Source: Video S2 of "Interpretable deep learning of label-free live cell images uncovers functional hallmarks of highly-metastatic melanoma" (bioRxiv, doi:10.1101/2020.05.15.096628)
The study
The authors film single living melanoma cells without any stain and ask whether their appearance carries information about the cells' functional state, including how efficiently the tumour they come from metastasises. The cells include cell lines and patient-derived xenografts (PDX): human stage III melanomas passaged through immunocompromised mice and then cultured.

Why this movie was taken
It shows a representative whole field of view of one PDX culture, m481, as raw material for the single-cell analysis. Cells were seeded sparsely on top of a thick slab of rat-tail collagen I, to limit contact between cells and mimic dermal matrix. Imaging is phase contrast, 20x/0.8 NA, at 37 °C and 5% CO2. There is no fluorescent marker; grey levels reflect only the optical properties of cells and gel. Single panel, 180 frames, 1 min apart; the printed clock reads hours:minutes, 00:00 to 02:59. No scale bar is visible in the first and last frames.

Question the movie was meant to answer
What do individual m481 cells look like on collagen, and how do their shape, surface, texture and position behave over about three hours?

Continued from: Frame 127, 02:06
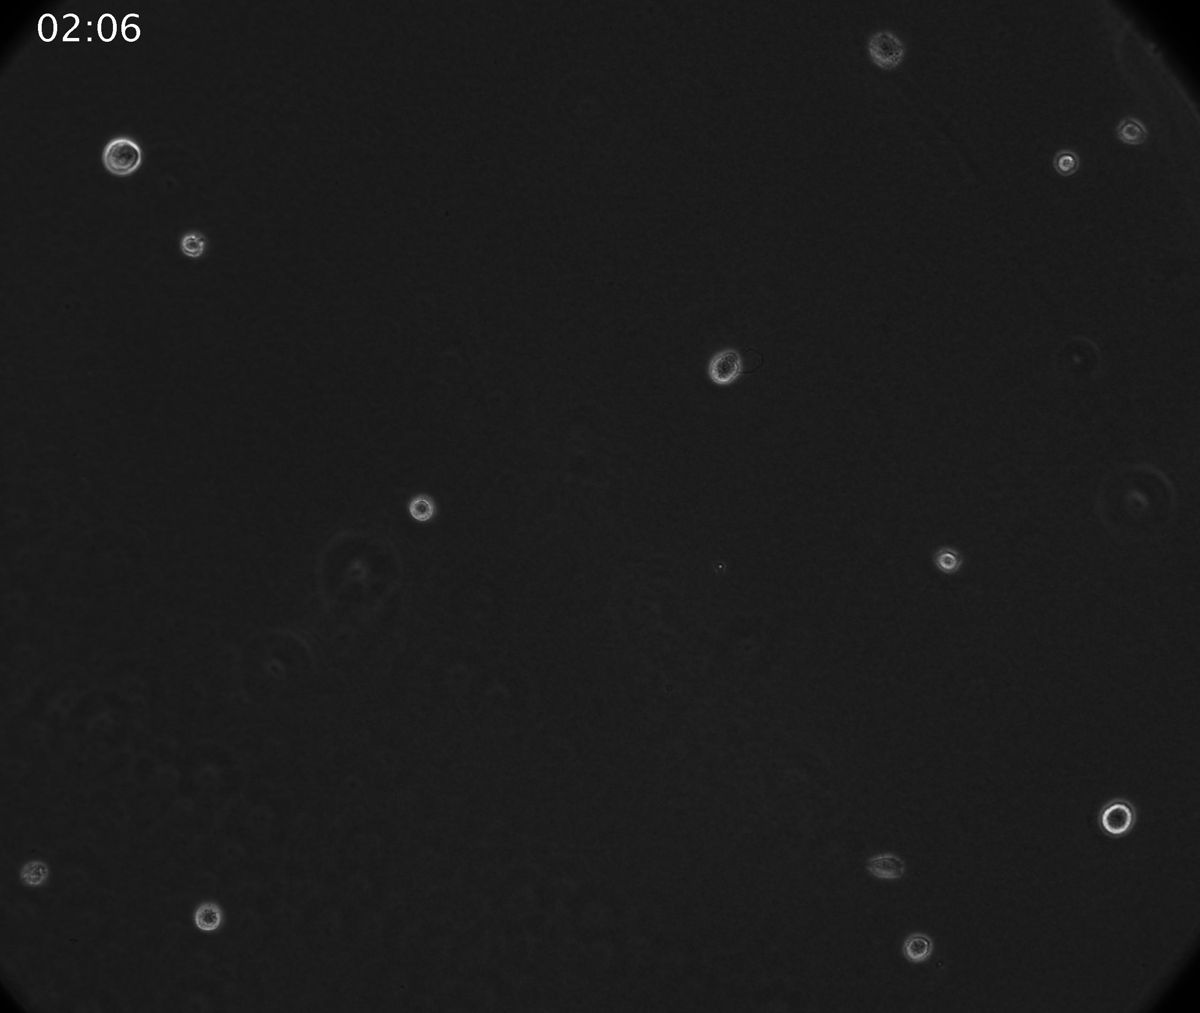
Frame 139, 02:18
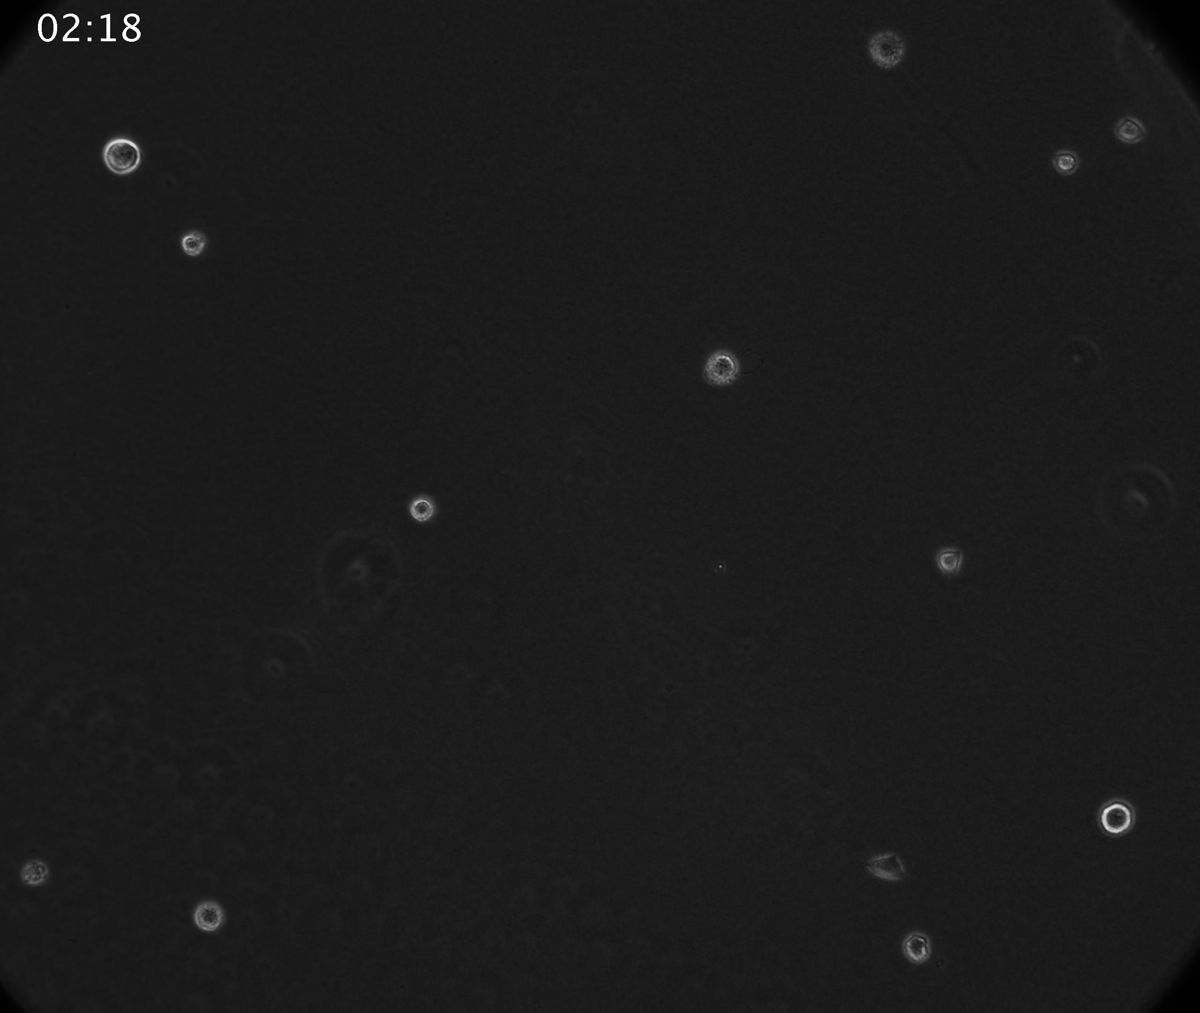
The granular cell near the centre rounds up, so the oval form at 02:06 was a transient bleb or deformation and not the start of spreading. The dome has mostly gone by 02:07, but large, pale blebs then rise in turn around the rim: toward the paired small cells at 02:10, about a quarter-turn away at 02:11 to 02:12, and on the opposite side at 02:17. Broad blebs at changing sites suggest that pressure is high and that cortex attachment fails over much of the surface, though rolling could also carry a weak patch around. Meanwhile the body shifts about a tenth of its diameter away from the faint loop.

The dull cell near the large bright-rimmed cell changes from a lens to a wedge, narrow on the side away from that cell and broad and sharp-cornered toward it, by 02:16 to 02:18. Adhesions at the corners with actomyosin pulling between them would do this; it stays in place, so front-rear polarity remains a guess.

The small cell between the central and large cells dims and grows a sharp corner with fine threads beneath it, another sign of local grip. The outer paired cell stays low and angular, and the inner one puts out a short point on the side away from its partner. No cell clearly migrates.

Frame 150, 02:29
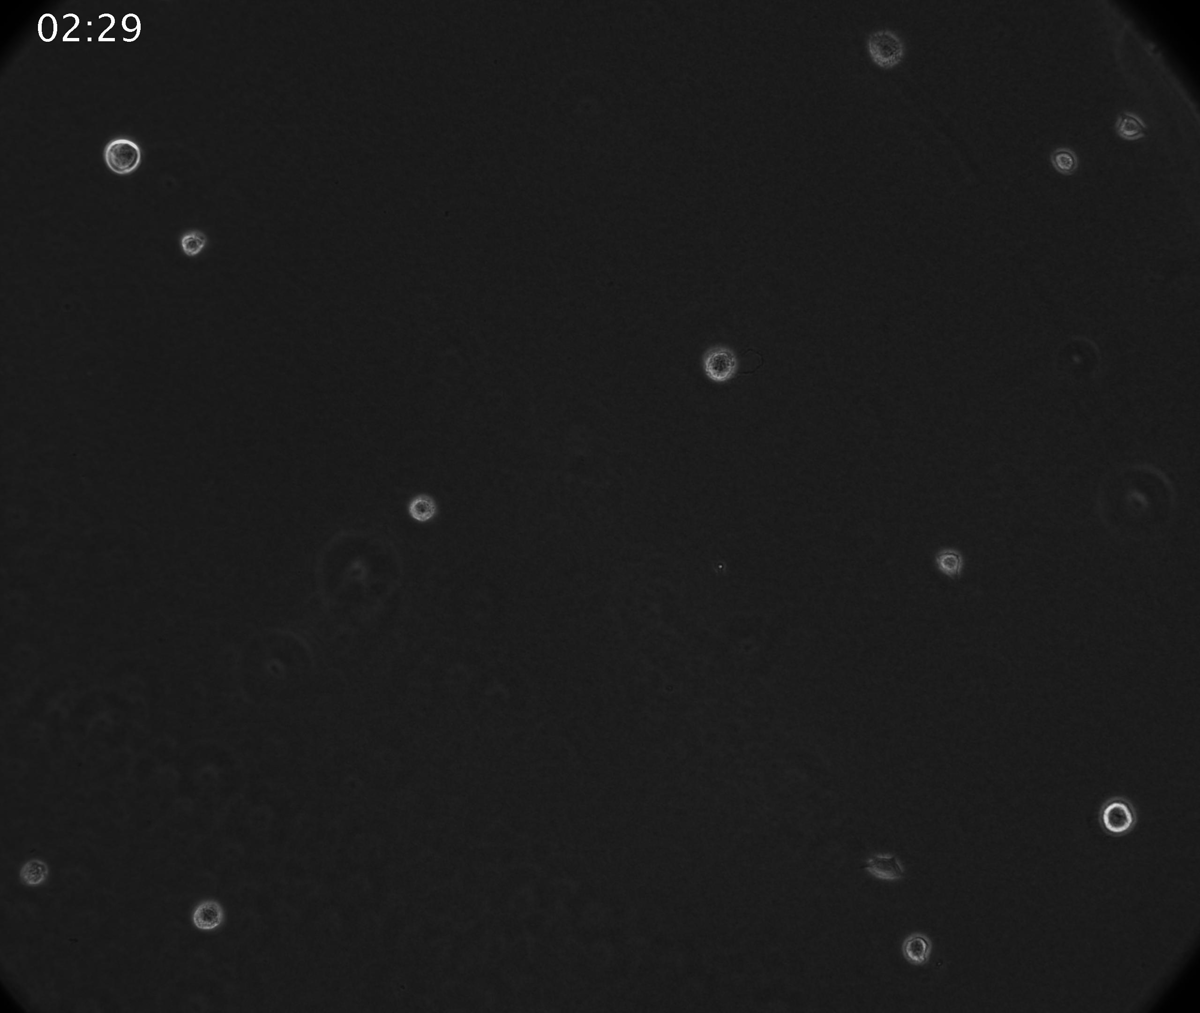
The granular cell near the centre completes another bleb cycle. Small blebs dot the side away from the loop at 02:20, the rim is closed at 02:21 to 02:22, and a dark bleb opens by 02:24 on the flank facing the paired small cells. Blebs there draw the outline into a teardrop by 02:27, and the cell is round again by 02:29. Myosin-driven pressure probably lifted membrane off a weak patch of cortex, and new actomyosin then pulled it back. The return to this flank favours a recurrently weak sector. The body moves another tenth of its diameter, its displacements since 02:06 adding up to slow travel and not jitter about one spot.

The outer paired cell changes most abruptly. It draws in to a compact, brighter form by 02:24, sends out a thin, dark process at 02:25 to 02:27, and by 02:29 is angular and shifted about an eighth of its diameter toward that side. Release and renewed grip on the fibres is a likely cause. The dull cell near the large bright-rimmed cell briefly rounds its broad end at 02:26 to 02:27, then sharpens again with a thin tail at its narrow end, so it keeps pulling on anchors without travelling.

The inner paired cell turns oval by about 02:22 and stays so, its bright core fading, perhaps from flattening or tilting.

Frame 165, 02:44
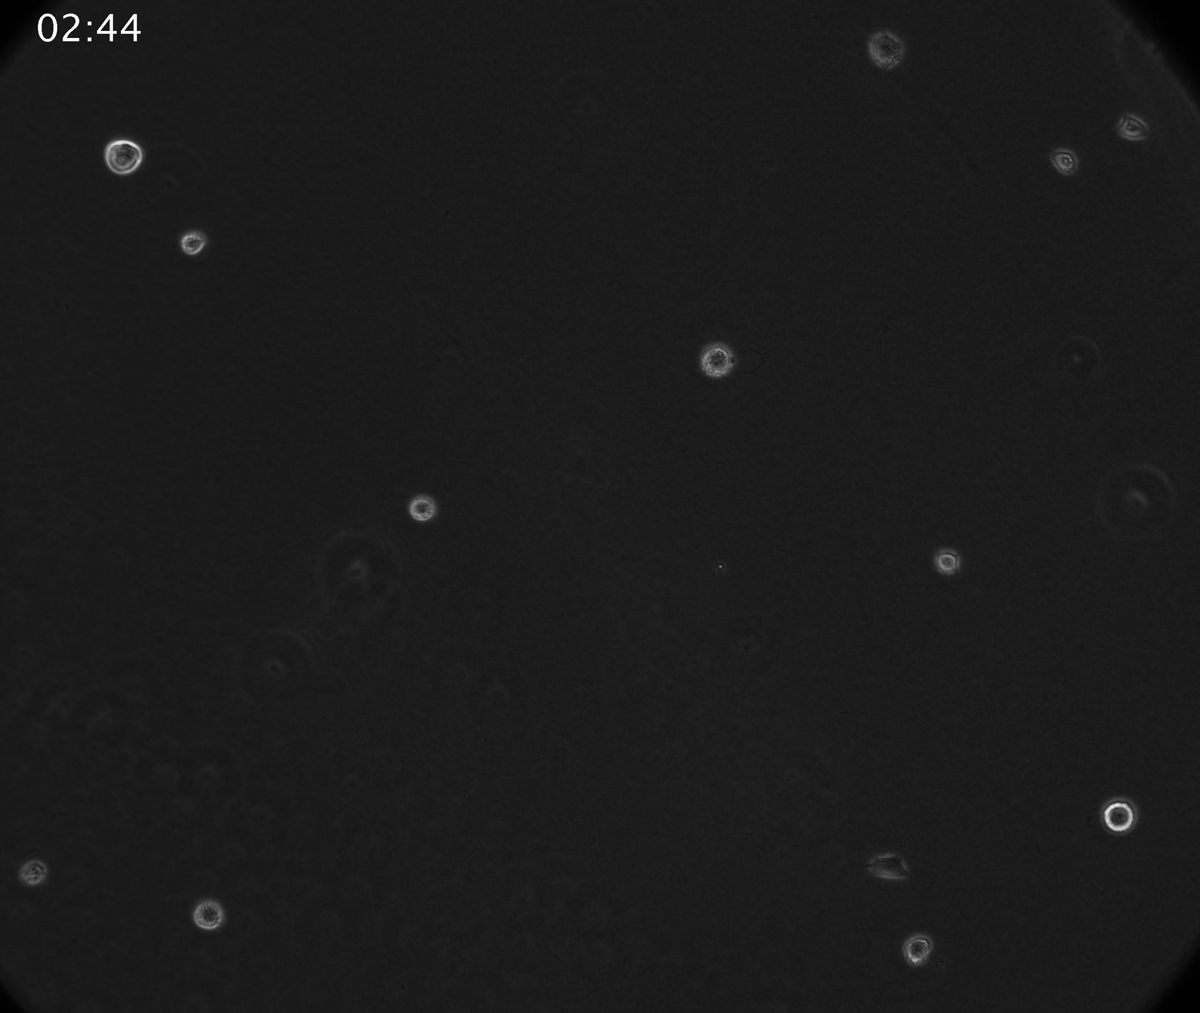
The outer paired cell is now stretching between anchors. It was angular at 02:29 and by 02:44 is a dim lens with pointed ends, almost in place, and a thin, dark process extends from one tip around 02:37 to 02:39. A process beyond the tip favours grip on the gel, with actomyosin pulling between the poles, over simple tilt. Its inner partner remains oval.

The dull cell near the large bright-rimmed cell shows a pull-and-release cycle. At 02:30 to 02:34 it is drawn out between thin processes at both ends; by 02:35 the narrow tip lets go and that end rounds up, and by 02:42 to 02:44 a tip has re-extended. Loss of an adhesion under tension and a new one nearby would explain this. The narrow tip regrows close to its old position, so little ground is gained.

The granular cell near the centre continues blebbing: a dark bleb opens toward the faint loop at 02:33 to 02:34, the rim is closed by 02:39, and a bleb returns there by 02:43 to 02:44. Its body moves another tenth of its diameter, still away from the loop, and more of the fixed line is uncovered where the cell had sat. Movement away from the blebbing flank means these blebs are not leading it; weak crawling or rolling could.

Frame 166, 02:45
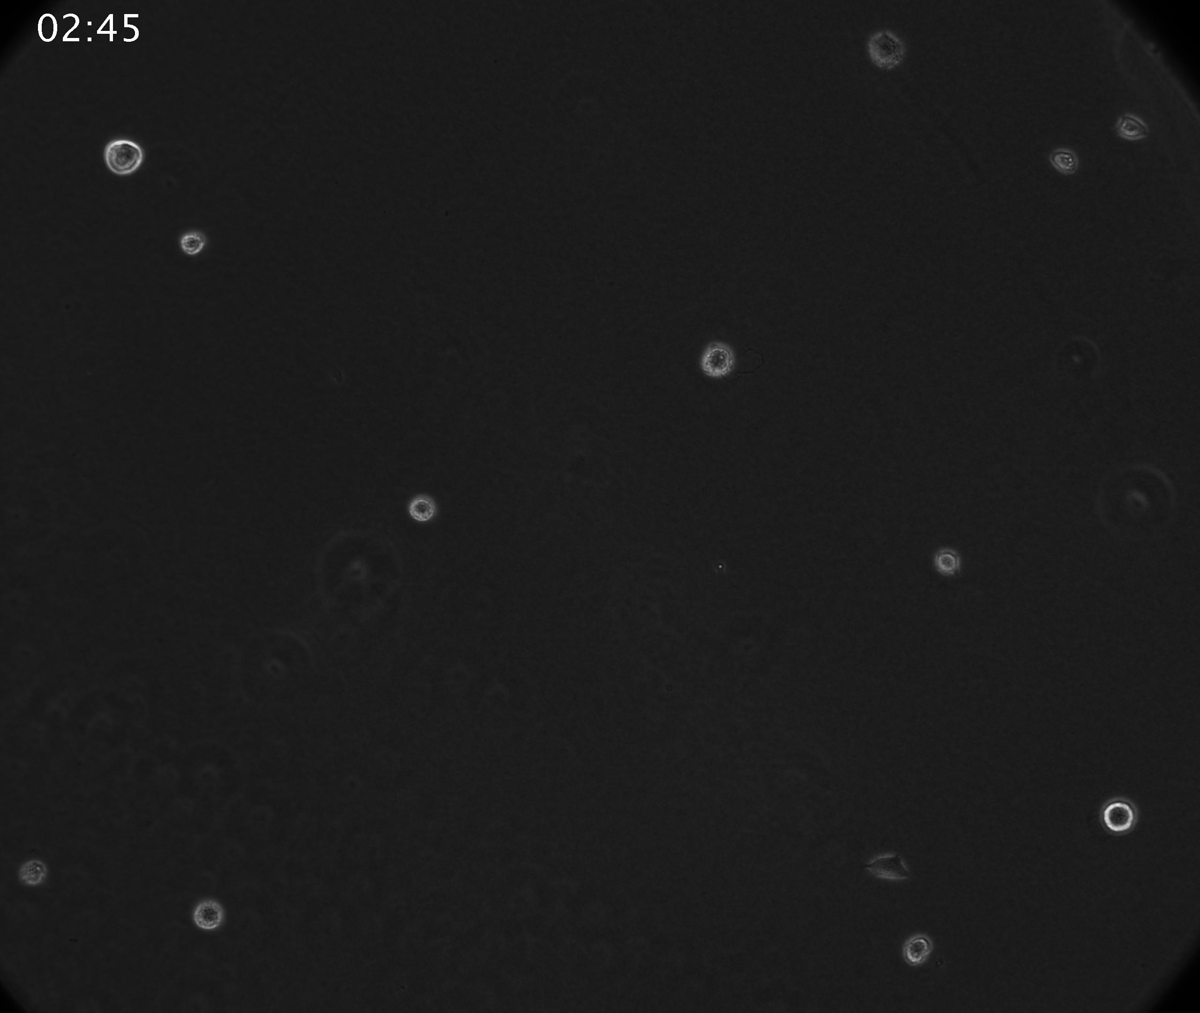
The granular cell near the centre pulls in its latest small bleb within a minute. The dark bleb that broke its rim on the flank facing the faint loop at 02:44 has gone by 02:45, while a shallow, pale bulge has risen about a quarter-turn away; the body has not measurably moved. This matches the fast retraction seen earlier, probably because actomyosin reassembles under the detached membrane and draws it back, and it shows again that one site can fail as another is sealed. The faint loop is unchanged, as expected for something fixed to the gel.

The rest of the field barely changes. The outer paired cell keeps its pointed lens form, its inner partner stays oval, and the dull cell near the large bright-rimmed cell stays tapered and in place. Bleb turnover therefore runs much faster here than changes in whole-cell shape or position.

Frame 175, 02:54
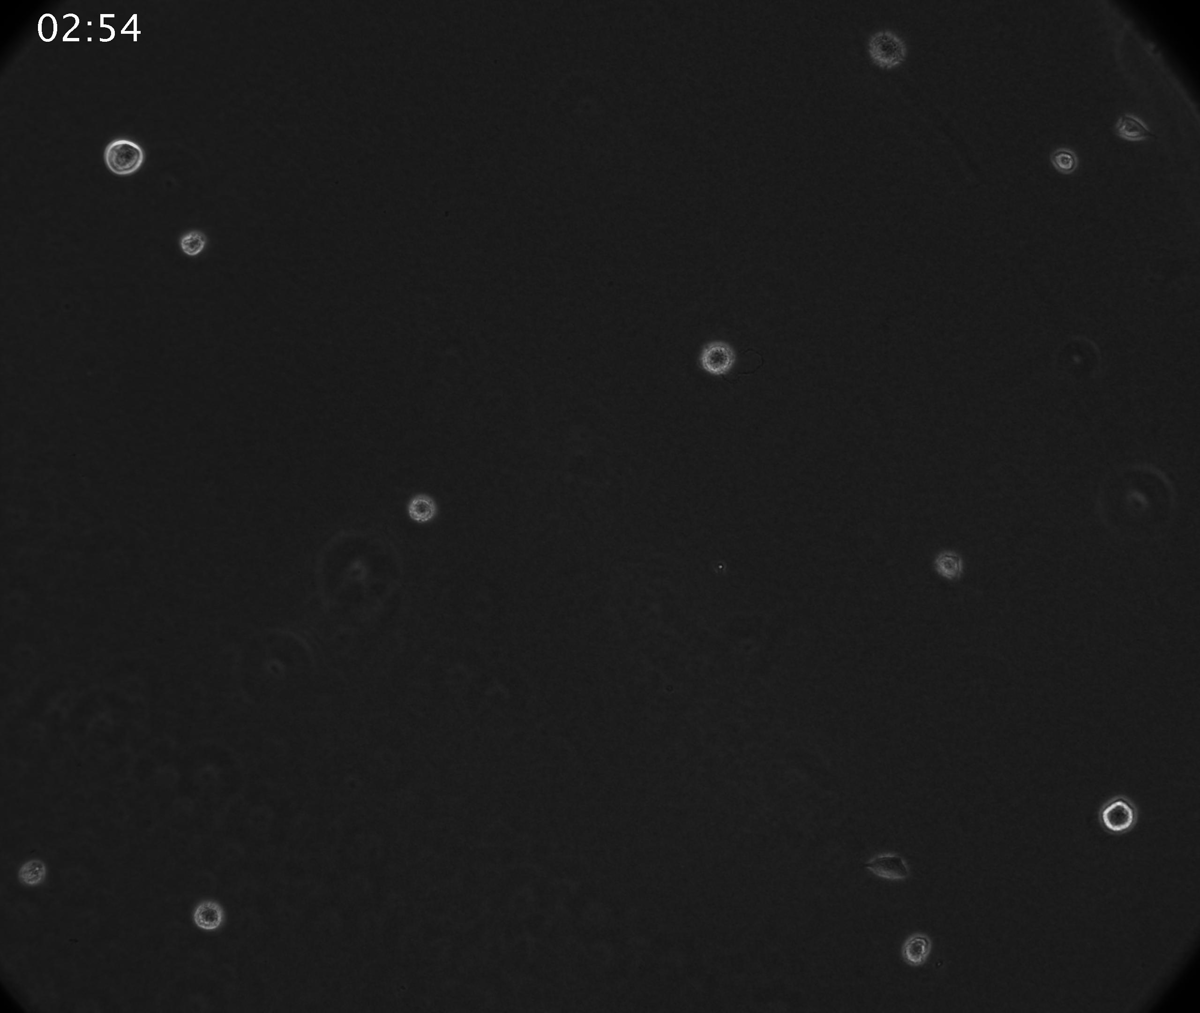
The small cell between the central and large cells is beginning to flatten. From about 02:48 to 02:54 its bright core fades, its outline broadens slightly and its edge becomes ragged and angular, with a shift of about a tenth of its diameter. It had shown corners and fine threads before, so adhesion probably now wins over cortical rounding here too, although settling could contribute.

The outer paired cell stays pointed and almost in place, with a thin, dark process at one tip at 02:53 to 02:54. It has held this stretched, anchored form since about 02:30, too long for a passing tilt to be the likely explanation. Its inner partner becomes a little less oval by 02:54, with a brighter core and almost no movement, probably because cortical tension evened out.

The granular cell near the centre opens another bleb at 02:51 on the flank facing the faint loop and has closed its rim by 02:53 to 02:54. This further supports a weak cortical sector that actomyosin keeps repairing. Its body edges a little further, in line with its slow travel since 02:06. The dull cell near the large bright-rimmed cell stays tapered at one end and in place, although its broad end rounds slightly. Neither flattening nor blebbing has yet produced rapid migration.

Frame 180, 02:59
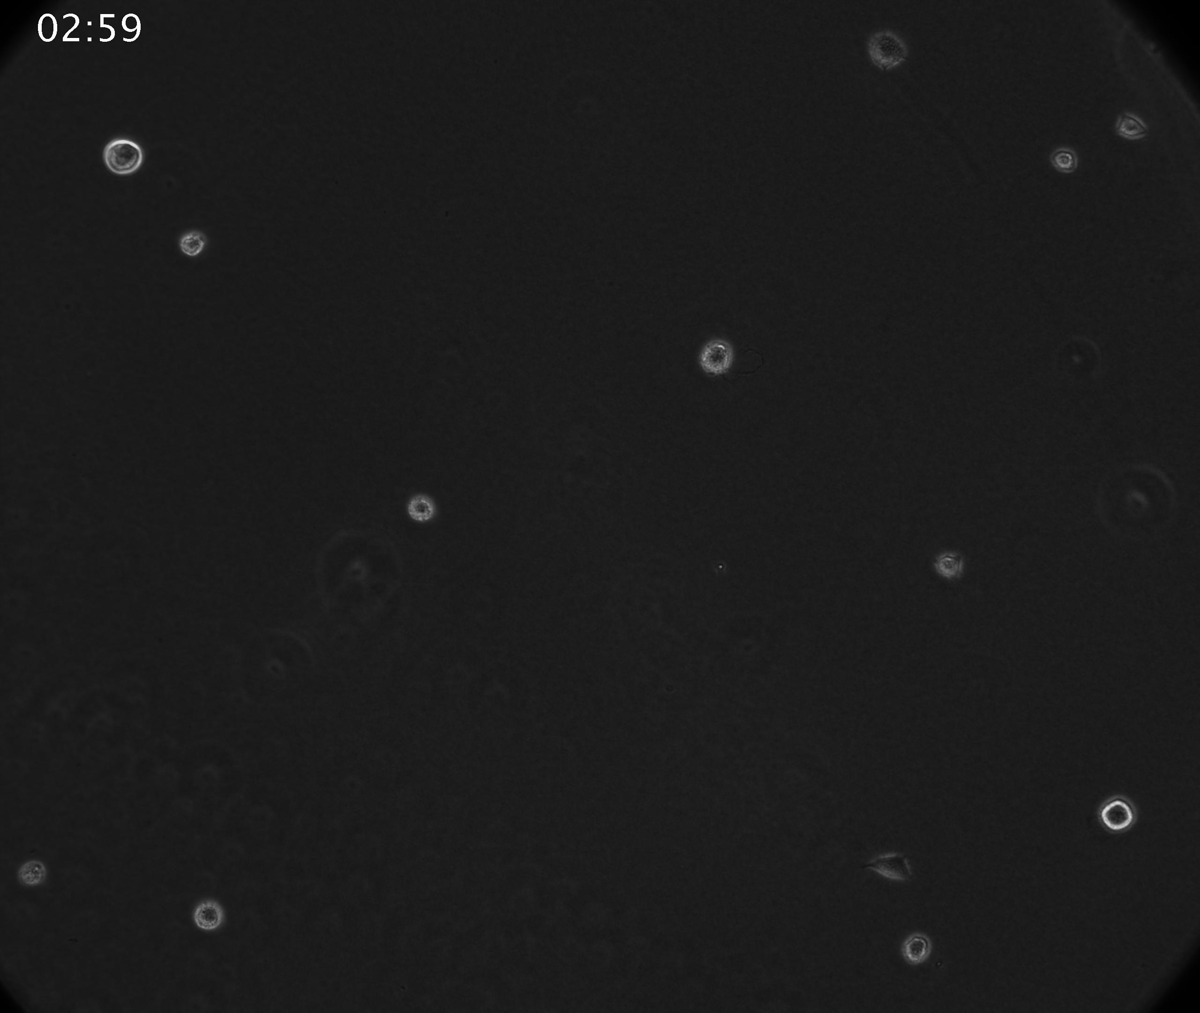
The dull cell near the large bright-rimmed cell sharpens its asymmetry again and reaches its greatest length. Its broad end, slightly rounded at 02:54, is square-cornered by 02:57 to 02:59 and has advanced a little, while the opposite tip is drawn into a thin tail that stays nearly fixed. This fits an anchored rear and a gripping front, a shape typical of an adherent cell, although adhesions cannot be seen and it has not yet travelled.

The outer paired cell becomes more compact and brighter, so its anchors may be partly releasing. The small cell between the central and large cells stays dim and ragged. The granular cell near the centre bulges toward the faint loop at 02:56, probably another broad bleb, then is rounder by 02:58 with only small bulges. The loop persists.

Over three hours, most of these m481 cells stay rounded and nearly in place, but about four dim and broaden, to very different extents, and only one becomes clearly tapered. The vigorous bleber stays round and moves slowly, by about half a diameter in all. Surface dynamics take minutes, whole-cell shape changes take tens of minutes, and neither yields rapid migration. Neighbours in the same culture therefore differ in adhesion and cortical behaviour, but this field alone cannot link that to metastasis.

